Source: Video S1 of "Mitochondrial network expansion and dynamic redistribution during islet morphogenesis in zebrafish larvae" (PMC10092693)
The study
The authors label mitochondria in pancreatic islet cells of living, anaesthetised zebrafish larvae, image them in 3D with a spinning disc confocal microscope, and measure the shape and behaviour of the mitochondria while the islet forms.

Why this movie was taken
It is part of the time-lapse description of newly emerging islet cells in 7–8 days post-fertilisation larvae, with no drug treatment mentioned. It is a single-panel 3D view of one isolated islet cell from a neurod:mitoGFP;neurod:memKate double transgenic. Green is GFP targeted to mitochondria; magenta is memKate, which marks cell membranes. The cell has a protrusion. The yellow clock runs from 00:00 to 00:09 in the frames seen. Its units are not printed; z-stacks were taken every 1–3 min, sometimes at irregular intervals, so it is probably h:min (about 9 min). A background grid is drawn, but its spacing is not given and there is no scale bar.

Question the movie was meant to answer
How do the mitochondria in the cell body and in the protrusion behave over time, relative to the shape of the cell?

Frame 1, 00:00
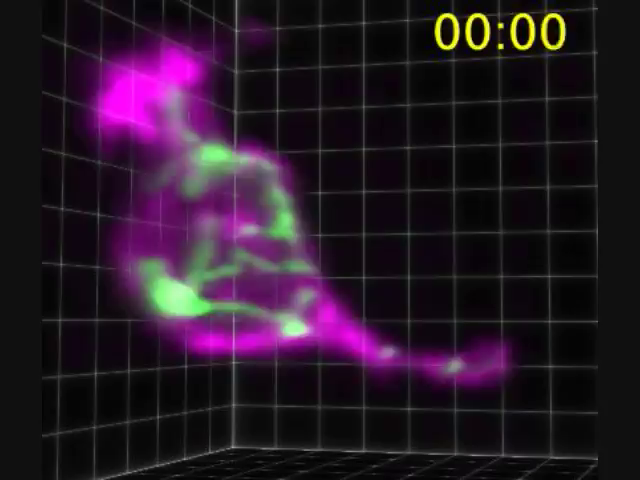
This isolated cell is a newly emerging endocrine cell of the larval islet, still irregular in shape and extending one long protrusion. Neurod switches on as pancreatic precursors commit to the endocrine fate, so here its promoter drives both matrix-targeted GFP and membrane-bound memKate. Mitochondria in such cells supply ATP and buffer calcium; in mature beta cells they also couple glucose metabolism to insulin release. From other cells, we know that fusion and fission set their connectivity, while kinesin and dynein carry them along microtubules and myosin can move or anchor them on actin (PMC5793800). The movie asks whether mitochondria in the body and the protrusion behave alike, and whether they follow changes in cell shape.

At the start, the cell body holds a branched mitochondrial network: thin tubules link thicker masses and curve along the cell's edge, around a mitochondria-poor space that is probably the nucleus. Blur along the optical axis could merge neighbouring mitochondria, so continuity is not proven. The protrusion instead carries two separate mitochondria: a small one along the shaft, and one near the widened end whose compact head trails a faint, curved tail into the tip swelling. Another compact mass lies near the protrusion's base. They may have been transported there, but one frame cannot show movement. At the opposite pole, memKate is concentrated, perhaps in folded membrane or a second, short process; a mitochondrial tubule reaches into it, and a faint separate patch of memKate lies just beyond.

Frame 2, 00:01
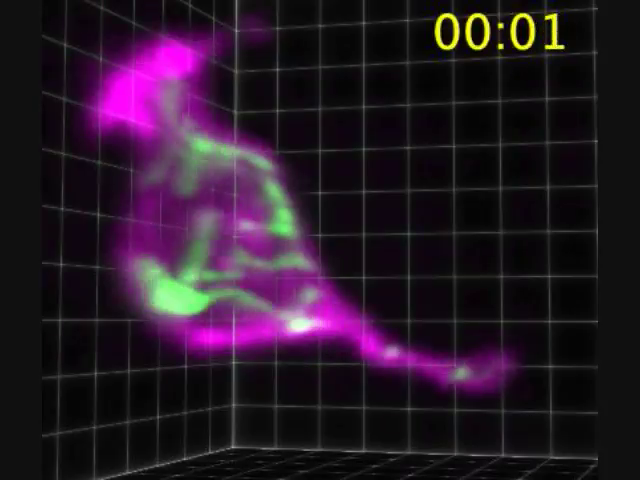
Within about a minute, the cell body remodels its mitochondrial network while the two protrusion mitochondria stay separate. Near the opposite pole, the rounded mass thins as a slender tubule comes to lie along the cell's edge, so matrix has probably been drawn out along the cortex, though a tilt of the organelle in depth could look similar. A dim stretch, already present at the start, still parts this tubule from the one further along the same edge. The thread from the large mass to the protrusion base bows but stays largely traceable, and a short neighbouring branch flattens away from the central tubules. Such bending and sliding suggests motor pulling or cytoskeletal flow; fission remains unproven at this sampling.

The protrusion's tip shifts slightly outward and to the side, and the tailed mitochondrion near it moves by a similar amount. The shaft mitochondrion moves less, so their spacing widens by roughly a tenth. The outer one is therefore probably carried with the tip while the process between them stretches or straightens a little.

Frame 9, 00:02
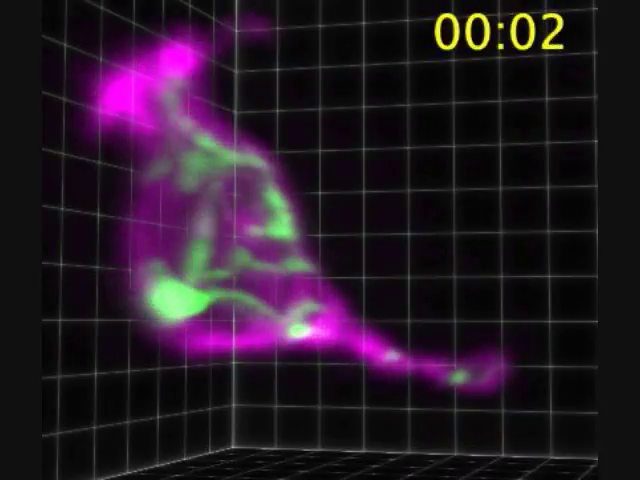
The cell body keeps reshaping its mitochondria within a minute, and the clearest change is at the protrusion's base. There, the small mitochondrion that lay apart from the compact mass is now a curved tubule reaching back to it. It may have elongated and fused, but a hooked organelle rotating into view would look similar, and only matrix mixing would prove fusion.

The large mass draws in its short arm and rounds up as the nearby cell margin moves slightly inward, so a local change in cell shape may be pushing the organelle. The central tubule now reaches faintly toward the network near the opposite pole, where a side branch has broadened against the edge tubule. The thread to the protrusion base persists, so this is remodelling rather than wholesale fragmentation.

The two protrusion mitochondria remain separate and nearly equally spaced, shifting slightly with the shaft while the tip makes no further advance. This again favours passive carriage over transport along the process.

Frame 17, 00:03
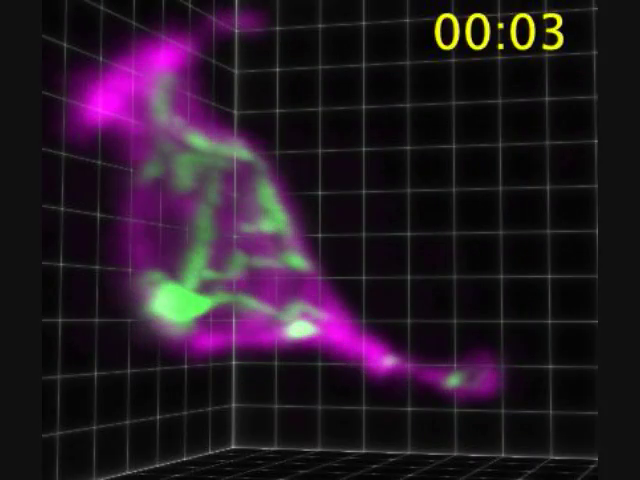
The cell body now draws its mitochondria into a more continuous network. The central tubule, faint along its far half a minute ago, runs as an even strand from the large mass to the network near the opposite pole. Matrix has probably spread along it by elongation or fusion, which would let distant regions share contents, though a tubule shifting in depth would also look more complete. Along the cell's edge, the thick mitochondrion slims, but dim stretches still part it from the tubules on either side, so continuity rises in one strand rather than everywhere.

At the opposite pole, the memKate-rich membrane spreads outward and a thin memKate link now joins it to the faint patch beyond. A mitochondrial tubule stands out more clearly in the neck, fitting a second process that mitochondria already occupy at its base.

At the protrusion's base, the hooked tubule flattens but still meets the compact mass, supporting a persistent contact. The protrusion's tip draws back and swings slightly sideways. The mitochondrion near the tip moves back and sideways with it, while the shaft one mainly moves sideways, so the process carries both but seems to shorten between them.

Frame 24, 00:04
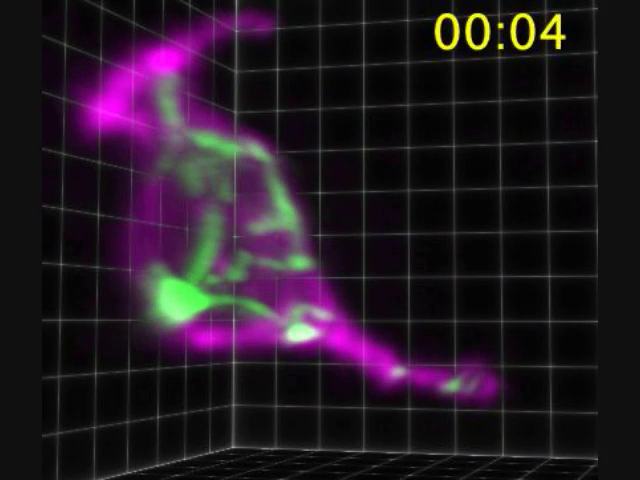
The cell body rearranges its mitochondrial connections, gaining continuity in one place and losing it in another. The central tubule now ends short of the faded network near the opposite pole, so the continuity seen a minute ago was brief. Fission or retraction could explain this, as could part of the tubule moving in depth. Along the cell's edge, meanwhile, the thick mitochondrion slims into a nearly unbroken tubule that follows the margin as it bows outward. The large mass tapers into a smoother thread toward the protrusion base, as if under tension.

At the opposite pole, the memKate link strengthens, so the pole and the patch beyond it now read as one curved arm, strengthening the case for a second process; its far end has hardly moved, so this is a clearer connection more than outgrowth. A mitochondrial tubule occupies its neck.

In the long protrusion, the distal part swings sideways. The shaft mitochondrion also shifts outward while the one near the tip barely follows along the axis, narrowing their spacing, and the latter's faint tail folds into a short limb beside its head. This weakens the idea of purely passive carriage. Because the local membrane swelling moves too, shaft deformation or flow remains as plausible as motor transport.

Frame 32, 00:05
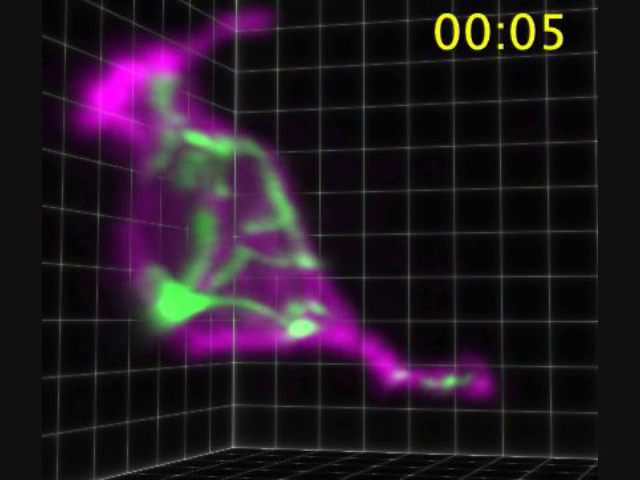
The cell is now remodelling mitochondria in both compartments. In the protrusion, the mitochondrion near the tip unfolds from a head with a side limb into a thin, beaded strand lying along the shaft. Its inner end extends back toward its neighbour, though a gap remains, while its outer end hardly moves. Meanwhile the tip draws back slightly, the shaft bends more sharply, and the shaft mitochondrion barely moves. Simple carriage with the process would not extend one end of one organelle, so motor pulling along microtubules is plausible. However, its curved tail was already there, so an organelle uncurling or turning to lie along the shaft could account for much of the change.

In the cell body, the short pieces beside the large mass align into a straighter strand that meets the thread from the edge. The edge tubule keeps its thin connection toward the mitochondrion at its lower end. The central tubule stays parted from the network near the opposite pole, so that gap is not momentary. The neck tubule shortens and thickens as memKate membrane gathers around the base of the curved arm, suggesting that the second process is reshaping too.

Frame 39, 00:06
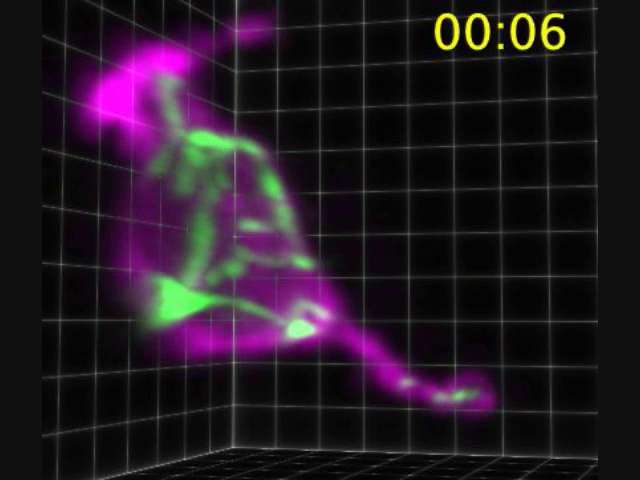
The cell rejoins part of its mitochondrial network while other strands become beaded. The central tubule again reaches the network near the opposite pole, so the two-minute gap may have been a tubule out of view rather than fission; re-fusion remains possible. The neck tubule lengthens and thins down to the edge tubule, undoing its earlier thickening. Meanwhile the strand beside the large mass breaks into beads, the edge tubule becomes uneven, and its side branch nearly parts from it. Elsewhere, such beading can precede fission or reflect uneven tension, but here no division is proven.

The protrusion swings its distal part clearly sideways as the shaft straightens, and both mitochondria go with it. On top of this shared swing, each also shifts outward, the strand more than its neighbour, so the strand sits deeper in the tip swelling and the gap between them widens slightly although the tip barely advances. Some movement relative to the membrane is therefore likely, by motors or local flow. At the protrusion's base, the hooked pieces become one arch reaching toward its entrance as the membrane there narrows, perhaps reorienting with it.

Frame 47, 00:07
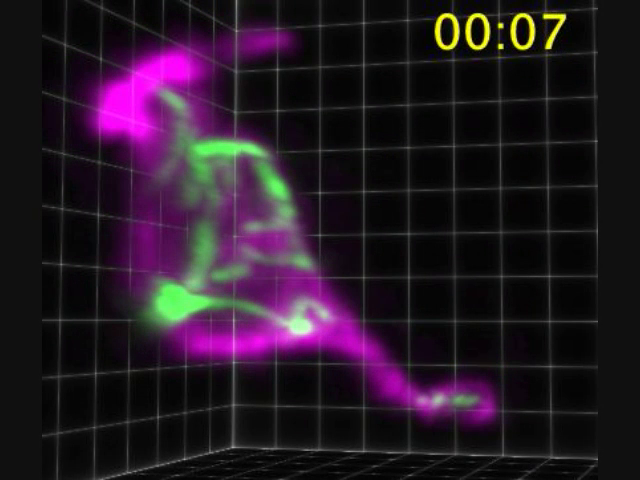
The cell now gathers its protrusion mitochondria into one row at the tip swelling. The shaft mitochondrion has probably moved outward to the neck of the swelling, where it lines up behind two further pieces that hold nearly the positions of the beaded strand's inner and outer parts, now more clearly separated. The tip itself hardly advances, so this is the strongest sign so far of movement relative to the process, by motors or local flow, although the shaft also bends and identity between time points is inferred.

In the cell body, the large mass rounds up as the neighbouring margin moves inward, again linking organelle shape to local cell shape. The beads beside it become one short rod, now parted from the edge thread, so their beading did not simply lead to fragmentation. The side branch regains its link to the edge tubule, while a gap opens higher along that edge and the central tubule fades again near the network.

At the opposite pole, the memKate arm makes its largest advance so far, its far end reaching well beyond where it had stayed until now, and the neck tubule bends along its curved base, probably reshaping with the membrane.

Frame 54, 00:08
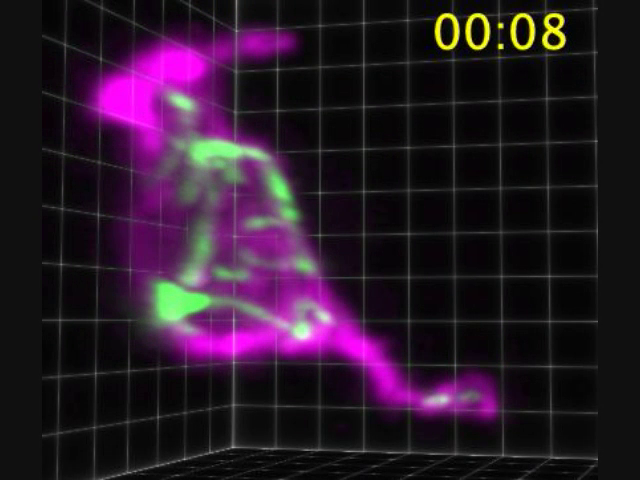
The cell holds its protrusion mitochondria at the tip swelling rather than moving them on or back. The two inner pieces now form one short, stronger mitochondrion at the neck of the swelling, still apart from the outer one inside it. Fusion or close alignment could both explain this, but the tip hardly advances and the organelles stay put, so last minute's outward shift was not simply a brief excursion.

In the second process, the neck tubule gathers into a short, compact body with only a faint link to the edge tubule. It may have contracted or be separating, but the same neck has thickened and thinned before. The memKate link between the arm and the pole, thin a minute ago, fills in again, supporting one continuous process, although memKate is brighter across the cell at this time point.

In the cell body, matrix gathers at the near end of the edge tubule while its far end thins toward the next segment, narrowing last minute's gap. The large mass becomes angular, so its rounding was reversible, and the protrusion-base arch becomes beaded. The signal is sharper here, so some new gaps may simply be better resolved.

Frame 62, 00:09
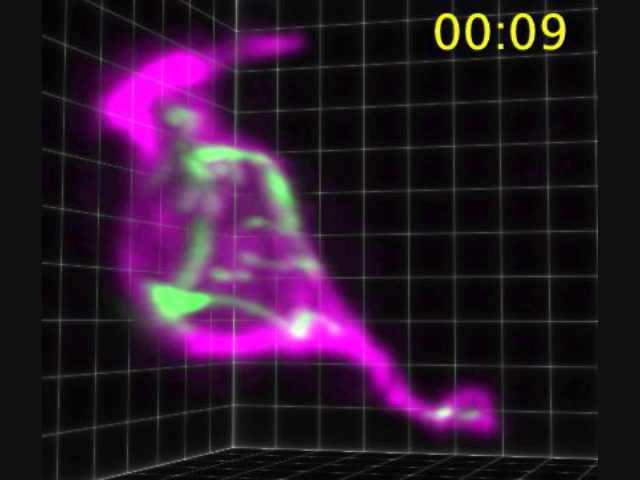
The cell swings the far part of its protrusion sideways, continuing the bend that has built up over the series. The mitochondrion inside the tip swelling and the one at its neck move with it, still separate. Here they are probably carried with the process, whereas the inner one's earlier outward shift was probably movement along it, so both behaviours seem to occur. The inner one becomes more compact, perhaps by contracting or turning in depth.

At the protrusion's base, the beaded arch becomes a compact mass with a thin tail pointing into the entrance, but no mitochondrion is seen entering. memKate looks broader there and at the opposite pole, yet it brightens across the whole cell while mitoGFP does not, so real widening of the membrane cannot be claimed.

In the cell body, the edge tubule's beads smooth into a more even strand, so that beading did not lead to lasting division. The central tubule thickens and nearly reaches the flattened large mass, and its far end strengthens slightly toward the polar network. At the opposite pole, the arm's far end advances a little more, as the neck mitochondrion dims and curls, possibly shifting in depth. The body's network thus keeps remodelling, while the protrusion's mitochondria remain few and discrete.

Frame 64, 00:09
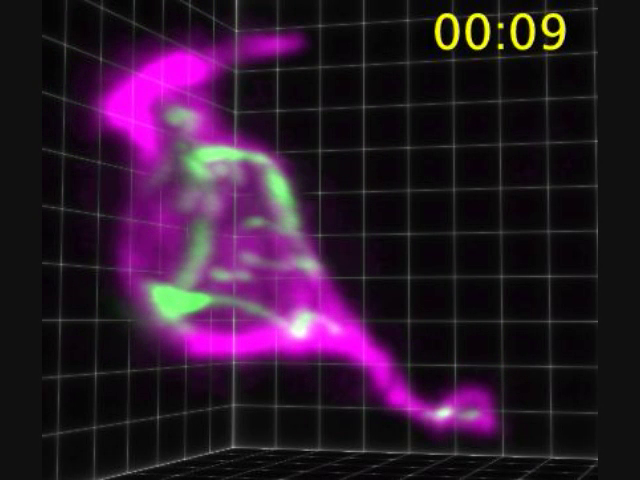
The cell shows no new change: its mitochondria and memKate membrane are the same as before and the clock still reads 00:09. This is almost certainly the last time point held on screen, so the stillness does not mean that mitochondrial movement has stopped.

Across the whole series, the cell body keeps a persistent but flexible mitochondrial network, whose gaps and beads often reverse within a minute or two. The protrusion draws its tip back a little and bends steadily sideways. It holds a few discrete mitochondria that often move with it and sometimes probably move along it, ending with one inside the tip swelling and one at its neck. They may supply ATP or buffer calcium there, but mitoGFP reports position and shape, not function. At the cell margin and the opposite pole, mitochondria sometimes reshape alongside the membrane, which suggests mechanical or cytoskeletal coupling without showing which drives the other. Fusion and fission remain unproven.

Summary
This newly emerging islet cell maintains two mitochondrial populations: a branched network in the body and a few discrete mitochondria in the long protrusion. In other cells, fusion, fission, cytoskeletal motors and membrane-linked forces set such arrangements.

Over about 9 min (clock units inferred), the network kept its overall layout while its links changed. The central tubule looked continuous at 00:03, was interrupted at 00:04–00:05, rejoined at 00:06 and faded again at 00:07–00:08. The edge tubule became beaded and then smoother again by 00:09, but some inner strands ended as separate pieces. A large mass persisted opposite the protrusion.

In the protrusion, two mitochondria began apart, a small one in the shaft and one near the tip with a faint curved tail. The outer one straightened into a strand at 00:05. By 00:07–00:08 the inner one had joined it at the tip swelling, one at the neck and one inside, although the tip had drawn back slightly rather than advanced. Throughout, and most clearly at 00:06 and 00:09, the distal process bent sideways and carried them along. At the opposite pole, a memKate patch present from the start became linked as an arm by 00:03–00:04 and reached farther mainly at 00:07, with a smaller advance at 00:09. The neck mitochondrion repeatedly changed shape.

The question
The movie answers this partly. Body mitochondria remain a network that repeatedly loses and regains links within a largely stable cell outline (00:03, 00:05, 00:06, 00:09), so much of its remodelling needs no large change in cell shape. Protrusion mitochondria stay few and discrete. They largely shift with the process (the outer one with the tip at 00:01 and 00:03, both at 00:06 and 00:09), but the inner one probably also moves outward along it: its distance to the tip falls by about half between 00:00 and 00:08, much more than tip retraction explains. Local shape coupling appears at the large mass (00:02, 00:07) and perhaps the second neck (00:05, 00:07). memKate brightens across the cell from 00:07 onward, so late membrane thickening cannot be read as growth. One cell, minute-scale sampling and blur in depth leave fusion, fission, organelle identity and cause unresolved.

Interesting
1. The shaft loses its visible mitochondrion while the tip swelling gains a second at its neck by 00:08. The cell may be supplying local ATP or calcium buffering, or anchoring mitochondria there. I am moderately sure of the net outward shift and unsure of its purpose. Photoconverting one mitochondrion, imaging every few seconds and disrupting microtubules or kinesin would test this.

2. The second arm's far end stays nearly still until 00:06, then advances by 00:07 and again by 00:09, without detectable mitochondria beyond its neck. Early outgrowth may not need mitochondria inside the arm, with ATP diffusing from the neck or coming from glycolysis, which supports lamellipodia in cultured podocytes (PMC4683464). I am fairly sure that the far end moves, but less sure that this is growth rather than a shift or turn of the arm, that mitochondria are absent, or that the arm belongs to this cell. Sparse membrane labelling, more sensitive mitochondrial imaging and an ATP sensor would help.

3. The large mass stays in one corner while thinner tubules change around it. It may be a swollen mitochondrion, a tight cluster or an anchored hub. Its persistence is clear, but its structure is not. Super-resolution or correlative electron microscopy, a centrosome marker and a membrane-potential dye could distinguish these.

